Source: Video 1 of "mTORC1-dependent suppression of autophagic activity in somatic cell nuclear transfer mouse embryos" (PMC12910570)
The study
The authors follow autophagy (the breakdown of cell contents in lysosomes) in living preimplantation mouse embryos, comparing embryos made by in vitro fertilization (IVF) with embryos made by somatic cell nuclear transfer.

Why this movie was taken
It shows the live imaging and per-embryo tracking used to measure autophagy, here in IVF embryos only (oocytes from BDF1 females). At 6 h after insemination, embryos were injected with mRNA for the probe GFP-LC3-RFP-LC3ΔG, which is cut in the cell into two proteins. GFP-LC3 (green) can join autophagosomes and be degraded; RFP-LC3ΔG (red) cannot, and serves as internal control. A higher red-to-green ratio means more autophagy. Panels, left to right: bright field (BF), merge of green and red, and tracking regions found by the software. Widefield fluorescence microscope, 20× objective, three planes 4 µm apart, every 30 min. The printed clock is hours:minutes after insemination, 24:00 to 96:00; embryos start at the 2-cell stage. Scale bar 20 µm.

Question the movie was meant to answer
How do the green and red probe signals in each embryo change over this period of development, and can each embryo be tracked?

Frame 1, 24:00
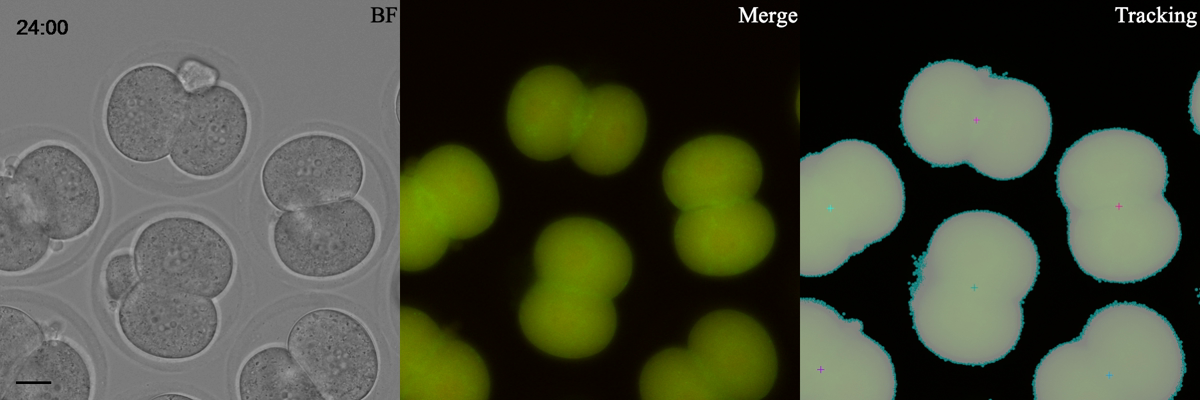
Each embryo here is two blastomeres inside a zona pellucida, with nuclei faintly visible in bright field and a polar body beside some of them. The blastomeres still carry much of the egg's cytoplasm. From other work, mouse embryos induce autophagy soon after fertilization to break down maternal proteins and recycle amino acids, then briefly suppress it until the 2-cell stage (PMC11864692), when the embryo's own genome is activated on a large scale.

The injected mRNA makes one fusion protein, which ATG4 proteases cut into equal amounts of GFP-LC3 and RFP-LC3ΔG. GFP-LC3 can be joined to lipid on autophagosome membranes and partly destroyed in lysosomes; RFP-LC3ΔG lacks the glycine needed for this and stays in the cytosol. Loss of GFP relative to RFP therefore reports accumulated autophagic breakdown.

At 24 h, both blastomeres of each embryo hold plentiful probe, with GFP-LC3 strong and mostly diffuse, so translation has worked and both daughters inherited the product. In the uppermost embryo, GFP-LC3 is also enriched with small specks along the contact between the blastomeres. RFP looks relatively stronger over some nuclei, perhaps because the two proteins enter them differently. The polar bodies are dim, as expected if they formed before injection. Out-of-focus widefield light would hide small autophagosomes, so the scarcity of puncta does not mean autophagy is off; this frame is the baseline.

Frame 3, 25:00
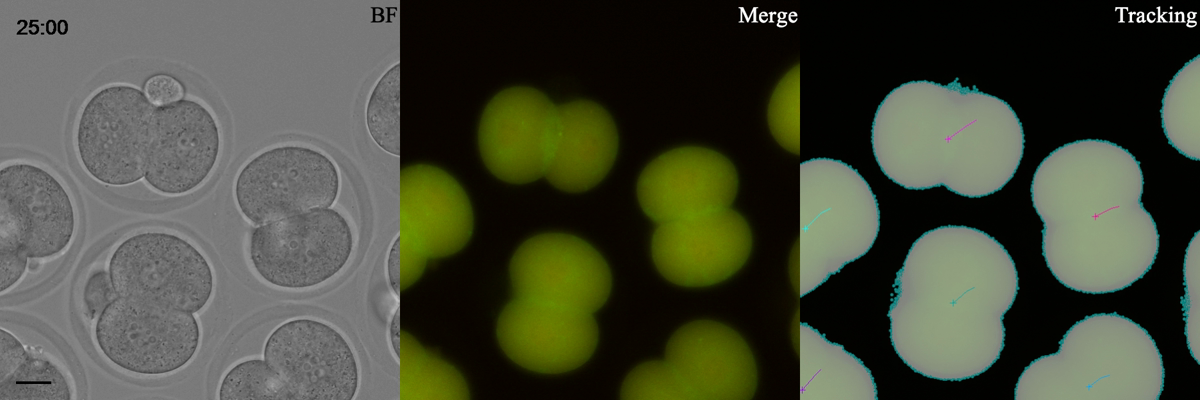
The embryos stay in interphase of the 2-cell stage: no blastomere divides, and in several the nuclei remain visible in bright field with round bodies inside, probably nucleolar precursors. An hour is short against a 2-cell stage that lasts most of a day in mouse, with a long G2. The balance of GFP-LC3 to RFP-LC3ΔG shows no clear shift, so any autophagic loss of GFP-LC3 is too small to see by eye, or is being offset by new probe translated from the remaining mRNA.

In the uppermost embryo, the GFP-LC3 specks along the contact between the blastomeres are still present. They could be LC3-bearing vesicles or probe aggregates; overlapping cells alone should brighten both proteins.

All the embryos shift together in the same direction, so their tracks record passive drift while each embryo's identity is kept.

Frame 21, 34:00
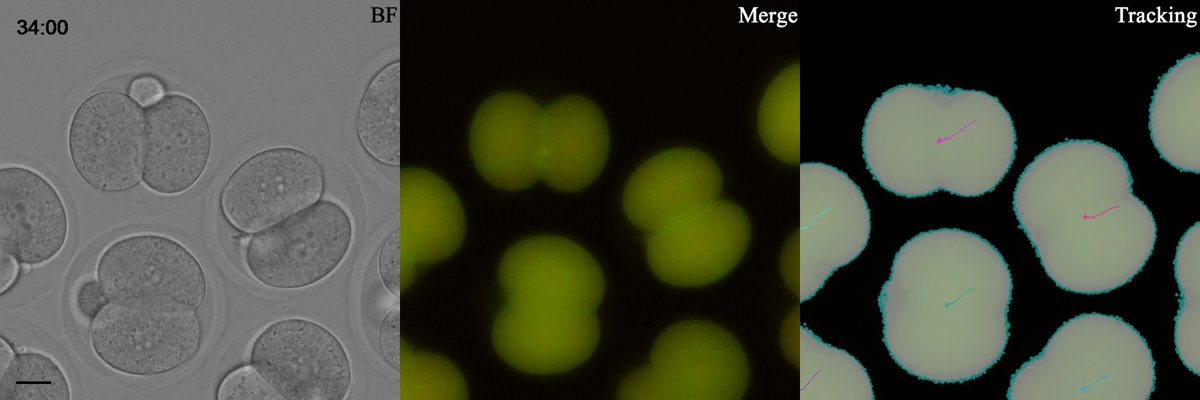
The embryos remain at the 2-cell stage, and no tracked blastomere divides during these nine hours. This fits the long G2 known in mouse, when the embryo's own genome takes over major transcription. Nuclei persist, and the round bodies inside some, such as those in the right-hand complete embryo, stand out clearly. They are probably nucleolar precursors maturing as ribosomal RNA synthesis begins, though focus also affects their visibility.

The probe dims gradually and its balance moves slightly away from GFP-LC3 in all embryos. Autophagic loss of GFP-LC3 outpacing new translation as the injected mRNA decays would do this. Bleaching or slower RFP maturation could contribute, so the eye cannot settle it without the measured ratio. The specks at the blastomere contact in the uppermost embryo persist, which argues against brief autophagosomes and somewhat favours aggregates or long-lived vesicles.

In the right-hand embryo, the blastomeres slowly turn within the zona; the drift shared by all embryos largely stops after about 28 h, and each track holds.

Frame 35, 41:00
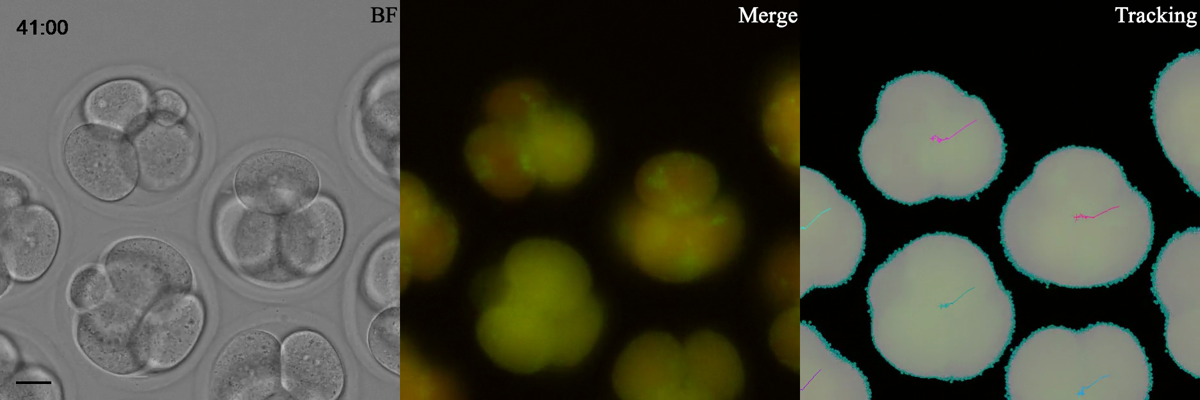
The embryos go through second cleavage, each on its own schedule. The partly visible left-edge embryo shows a divided cell by about 35:30, the right-hand embryo divides both blastomeres between 36:30 and 37:30, and the bottom-edge embryo follows by 38:00. Sister blastomeres can differ: in the uppermost embryo the first divides by 38:00 and the second at about 39:30, when it abruptly shrinks to a small sphere with another cell partly beneath it. In the lower-left embryo they divide by 38:30 and 40:00.

All cells keep their GFP-LC3-rich balance just after division. The uppermost's first two daughters then shift toward RFP-LC3ΔG from about 39:30, the right-hand cells from about 40:00, and the uppermost's second pair only from about 41:00, about as much later as it divided. The lower-left embryo has hardly shifted. GFP-LC3 falls while RFP-LC3ΔG stays level, and neighbouring cells differ under the same illumination, so uniform bleaching cannot be the sole cause. In cultured cells autophagy is repressed during mitosis (PMC7138195), and in mouse embryos autophagy is high from the 4- to 8-cell stage (PMC11913445), so these daughters are probably raising it as they enter the 4-cell stage.

GFP-LC3 specks appear in the shifting cells from about 39:30, possibly autophagosomes. The uppermost's earlier contact specks had faded before cleavage. Redder patches within cells are probably re-formed nuclei. Tracks hold through division.

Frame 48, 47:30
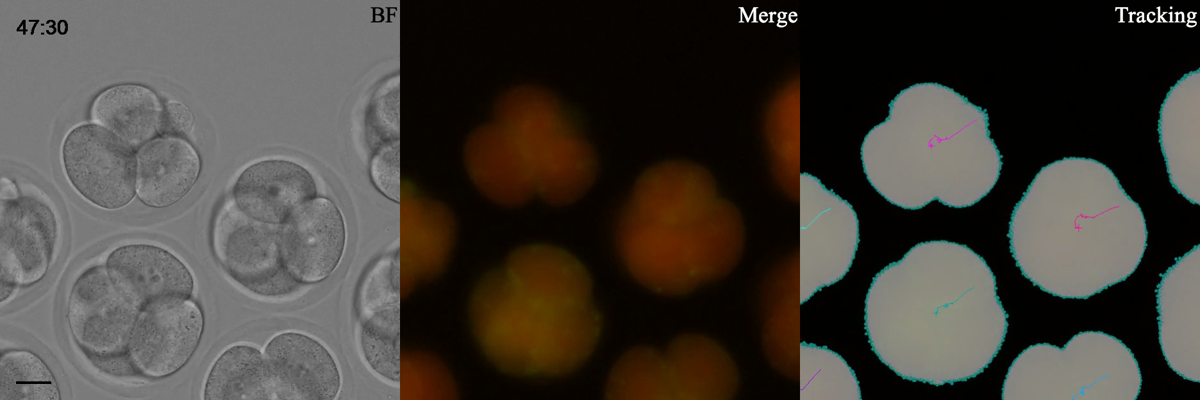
The embryos rebalance strongly toward RFP-LC3ΔG as they settle into the 4-cell stage. From 40:00 to 47:30, GFP-LC3 falls to about a third in the uppermost and right-hand embryos and to about half in the lower-left one, while RFP-LC3ΔG loses less than a tenth. Selective loss of the protein that can be lipidated is what autophagy would produce while little new probe is made. In the uppermost and right-hand embryos, GFP-LC3 specks are prominent until about 44:00, then fade as the diffuse GFP-LC3 falls. That order fits autophagosomes delivering GFP-LC3 to lysosomes, though a shrinking GFP-LC3 pool would also dim any speck. From other work, lysosomes in mouse embryos acidify further from the 2- to the 4-cell stage (PMC11913445), which would help.

In the uppermost embryo, the later-dividing pair follows its neighbours by about one and a half to two hours, gaining specks by about 42:00. This suggests a programme timed cell by cell, perhaps from each division. The lower-left embryo lags by about three hours: it shows specks from about 43:00 and still keeps the most GFP-LC3 at 47:30. Its own divisions were later by less than that, so the lag is not only a matter of cleavage time.

The right-hand blastomeres repack into a more compact cluster, slightly shifting their track; each embryo's identity holds.

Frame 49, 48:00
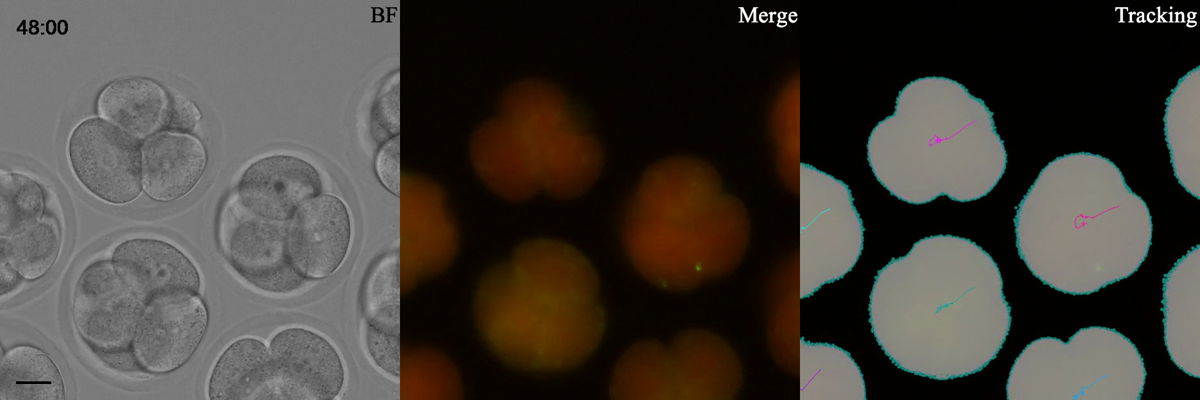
The embryos remain in 4-cell interphase, with no clear division among the fully visible ones. Half an hour is short against a stage that usually lasts about half a day in mouse. The balance keeps moving slowly toward RFP-LC3ΔG, and the lower-left embryo still keeps the most GFP-LC3, so its lag is not closing quickly enough to see in one interval.

The right-hand embryo now shows one compact, bright GFP-LC3 spot near its lower margin, faint half an hour earlier, with a dimmer one nearby. It stands out because the diffuse GFP-LC3 has fallen. It could be a cluster of autophagosomes, but a faint counterpart in RFP-LC3ΔG, which cannot be lipidated, makes a probe aggregate or debris brought into focus more likely.

The partly visible left-edge embryo shows rearranged cell outlines, from turning or possibly cleavage. All embryos shift together, which is passive drift, and their tracks hold.

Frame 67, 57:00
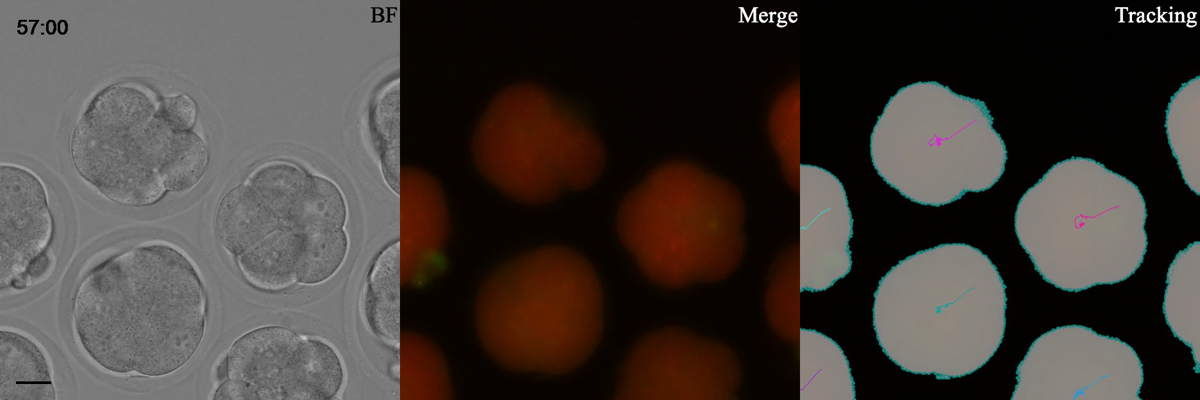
The embryos complete third cleavage and begin compaction. The right-hand embryo gains smaller cells from about 49:30, the uppermost over roughly 51:00–54:00, and the lower-left only between 52:30 and 54:00. Yet the lower-left embryo compacts furthest, losing its cell outlines to form a nearly smooth ball by 57:00. In mouse, E-cadherin adhesion and actomyosin contraction at the outer cortex flatten 8-cell blastomeres together this way. The uppermost embryo is only partly compacted, with a blastomere still bulging.

The balance moves further toward RFP-LC3ΔG because GFP-LC3 keeps falling, more slowly than before, while RFP-LC3ΔG stays nearly level. The lower-left embryo narrows its gap but still holds the most GFP-LC3 relative to RFP-LC3ΔG at 57:00. Continued autophagic loss of GFP-LC3 with little resynthesis would explain this. A small body beside the left-edge embryo instead stays GFP-LC3-rich from about 49:30. It may be a fragment unable to degrade the probe, or autofluorescent dying material.

The right-hand embryo's bright spot fades by 49:30, though other specks show in that embryo from 50:30; it may have broken up or left focus. Tracks hold through cleavage and compaction.

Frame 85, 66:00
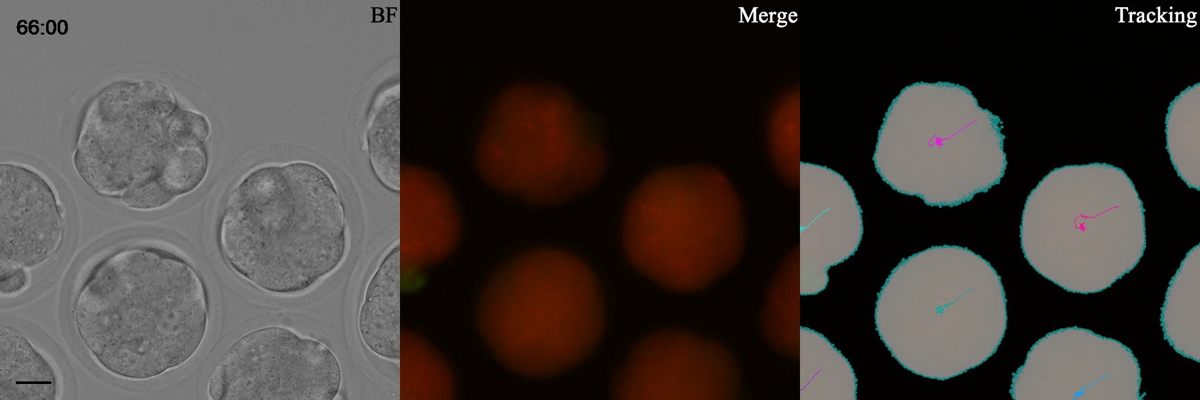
The embryos move through the compacted morula stage, loosening and tightening again. The right-hand embryo smooths by about 60:00, bulges with rounded cells from 62:00 to 65:00, then is nearly smooth at 66:00. This suggests fourth cleavage: in mouse, mitotic blastomeres round up and partly lose their flattened contacts, then recompact. No complete division is clear, so cell number remains uncertain. The uppermost embryo bulges briefly at 62:00, tightens, then becomes uneven again at 65:00–66:00, perhaps through the same process. The lower-left embryo stays compact.

GFP-LC3 falls by a further sixth or so while RFP-LC3ΔG loses only about a twentieth, so slow autophagic loss probably continues although little GFP-LC3 is left. The lower-left embryo comes close to its neighbours but still keeps slightly more GFP-LC3. Small RFP-bright specks begin to show in the right-hand and left-edge embryos by about 63:00. They could be acid-resistant RFP collecting in lysosomes, as reported in other mammalian cells (PMC9385206), or aggregates.

The probe-poor rounded body beside the uppermost embryo resembles the polar body present since the 2-cell stage. The left-edge GFP-LC3-rich body persists and lies partly inside that embryo's tracked region at times, which could lower its measured ratio. Tracks hold through these shape changes.

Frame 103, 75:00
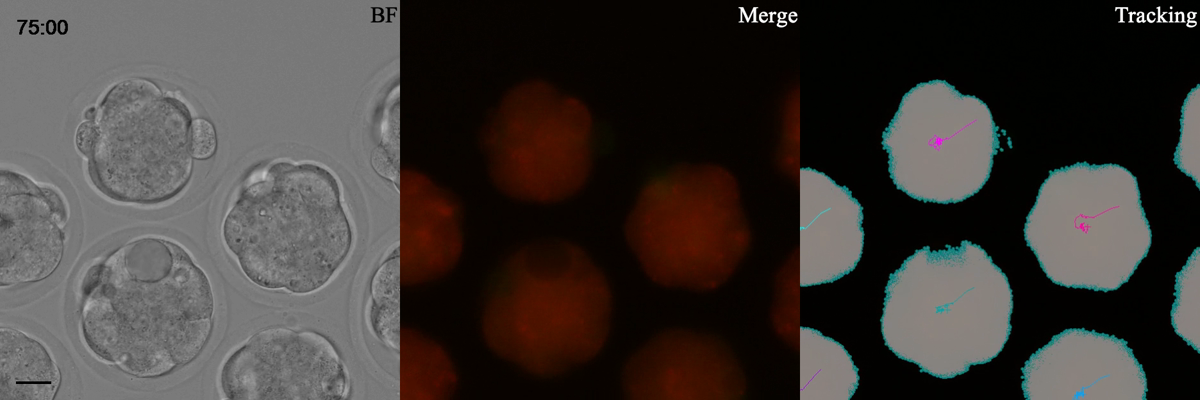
The lower-left embryo has probably begun to cavitate. A rounded, granule-free space with little probe appears against its outer edge at 75:00 and was not evident at 74:30. In mouse, trophectoderm pumps ions inward, water follows, and tight junctions seal in the fluid. A vacuole or a probe-poor excluded cell is also possible; only growth would settle it. The tracked outline dents over the space, but the embryo keeps its identity.

Before this, that embryo bulges with rounded cells at 67:00–68:00 and is much smoother by 69:00, probably its fourth cleavage. The uppermost smooths by 67:30, then it and the right-hand embryo turn lobed over about 72:00–75:00, perhaps through further divisions. The probe-poor body beside the uppermost never joins it, which supports a polar body or fragment.

The balance still creeps toward RFP-LC3ΔG, much more slowly than at the 4-cell stage. GFP-LC3 is now faint, and RFP-LC3ΔG also begins to fall, by about a tenth up to 74:00 in the right-hand and lower-left embryos, presumably through ordinary turnover or bleaching. Further GFP-LC3 loss is therefore harder to assign to autophagy alone.

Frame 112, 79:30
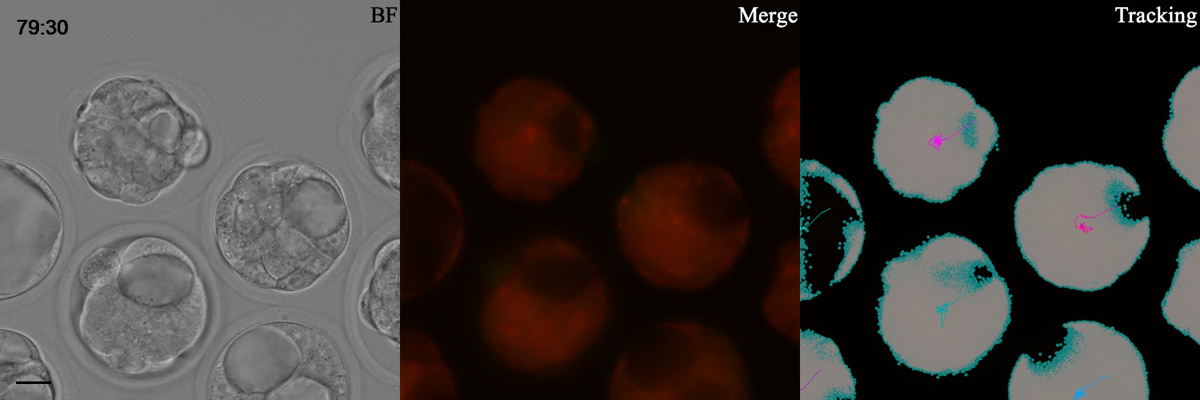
The embryos become blastocysts, each cavitating on its own schedule. The lower-left embryo's fluid space enlarges and its outer cells stretch thin around it by 76:00–78:00, making the vacuole or excluded cell I had left open unlikely. The left-edge embryo's cavity expands until a thin rim surrounds it, and the bottom-edge embryo has a large cavity by 78:00. The right-hand embryo's cell outlines sharpen at 79:00, before its cavity appears at 79:30, when the uppermost also shows one. In mouse, pressurised fluid first opens small pockets between cells; that may be what sharpens these outlines.

Between 78:00 and 79:00, the lower-left embryo partly collapses, shrinking from its zona, then starts refilling by 79:30. Its seal probably leaked, for a reason this movie does not report. A granular round body now stands clear of its surface. It holds little RFP-LC3ΔG but a relatively strong GFP-range signal, unlike the embryo's cells, so it is probably the polar body seen beside this embryo at the 2-cell stage, or a fragment, rather than a trophectoderm cell.

Cavities dim both probe proteins, with no clear shift in their balance. The tracked regions omit parts of the cavities, but each embryo's identity holds.

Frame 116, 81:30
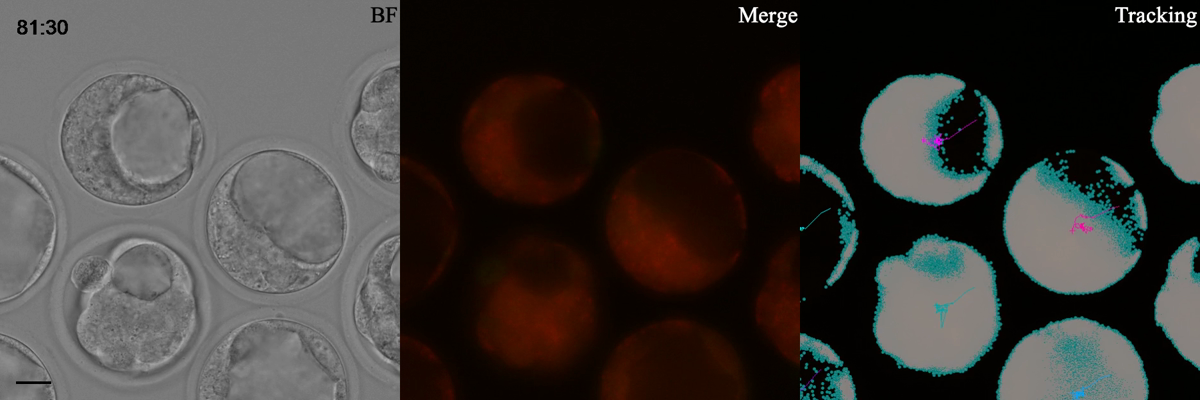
The uppermost and right-hand blastocysts now keep the fluid they pump. Their cavities grow steadily to about half of each embryo, their surfaces become smooth and taut, and the internal cell outlines give way to one continuous space. This fits small pockets merging under pressure. The remaining cells lie crowded to one side, presumably including the future inner cell mass, while the outer cells stretch into a thin wall. The rounded body beside the uppermost embryo flattens against the zona by 81:30, apparently squeezed there by the expanding embryo. It stays separate from the wall, poor in RFP-LC3ΔG with a relatively strong GFP-range signal, which supports a polar body or fragment.

The lower-left embryo refills until 80:30, then collapses again by 81:00, pulling away from its zona, with its cavity slightly larger at 81:30. Its own RFP-poor granular body pops out again with the collapse. Slow filling and loss within one interval suggest a recurrent leak, helped by tension in the wall.

RFP-LC3ΔG still dominates where cells are thick. Tracked regions increasingly omit cavities, so centroids can shift toward the cell mass without true movement.

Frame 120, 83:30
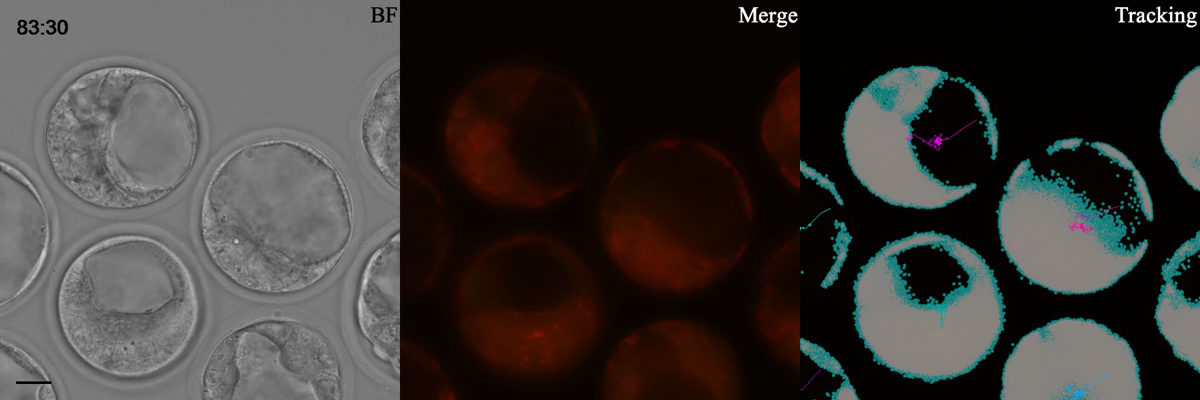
The lower-left embryo reseals and refills after its second collapse. Its cavity grows at every step, and by 83:00 its surface is round and close against the zona again. The granular body beside it is pressed flat between wall and zona by 83:00 and stays poor in RFP-LC3ΔG, so it looks like a polar body or fragment pushed aside by the swelling embryo rather than a trophectoderm cell returning to line. Recovery within about two hours suggests a transient leak with ion pumping intact.

The uppermost and right-hand blastocysts keep expanding as their walls thin. At 83:30, the uppermost's cell mass abruptly becomes uneven, with a probe-poor wedge. This could be a new fluid pocket, cell rearrangement or turning. The bottom-edge embryo's cavity becomes angular and indented, possibly a small collapse.

RFP-LC3ΔG dominates, and bright RFP specks stand out more strongly in the lower-left cells by 83:30 as the diffuse signal thins. Since this protein cannot be lipidated, they may be aggregates or acid-resistant RFP in lysosomes, though autofluorescence is possible. The uppermost's centroid moves toward its cell mass as its region omits the cavity.

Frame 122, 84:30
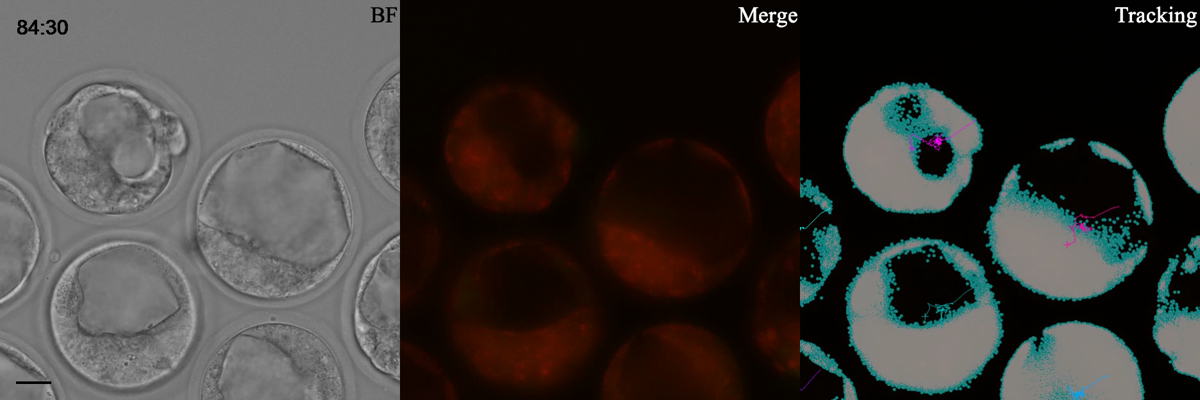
The uppermost blastocyst opens a second fluid pocket, then partly collapses. By 84:00 a distinct space lies beside the main cavity, divided from it by a band of cells, so the wedge at 83:30 was probably this pocket forming. By 84:30 the embryo has shrunk from its zona, the main cavity is much smaller, and the new pocket remains, looking larger. Some fluid may pass between them, but the smaller embryo must also have lost fluid outward, probably through a trophectoderm leak as in the lower-left embryo.

Rounded bodies now bulge from the collapsed side, where the flattened body lay earlier. A GFP-rich, RFP-poor patch marks the outermost of them, outside the RFP-rich wall, so the separate body has probably rounded up again as the pressure on it fell. Trophectoderm cells thickening beneath it may form the other bulges.

The right-hand and lower-left cavities keep growing, and the bottom-edge cavity loses some of its indentation. RFP-LC3ΔG still dominates. Collapse thickens the uppermost's wall and closes gaps in its tracked region, so changes in area there reflect fluid loss, not autophagy.

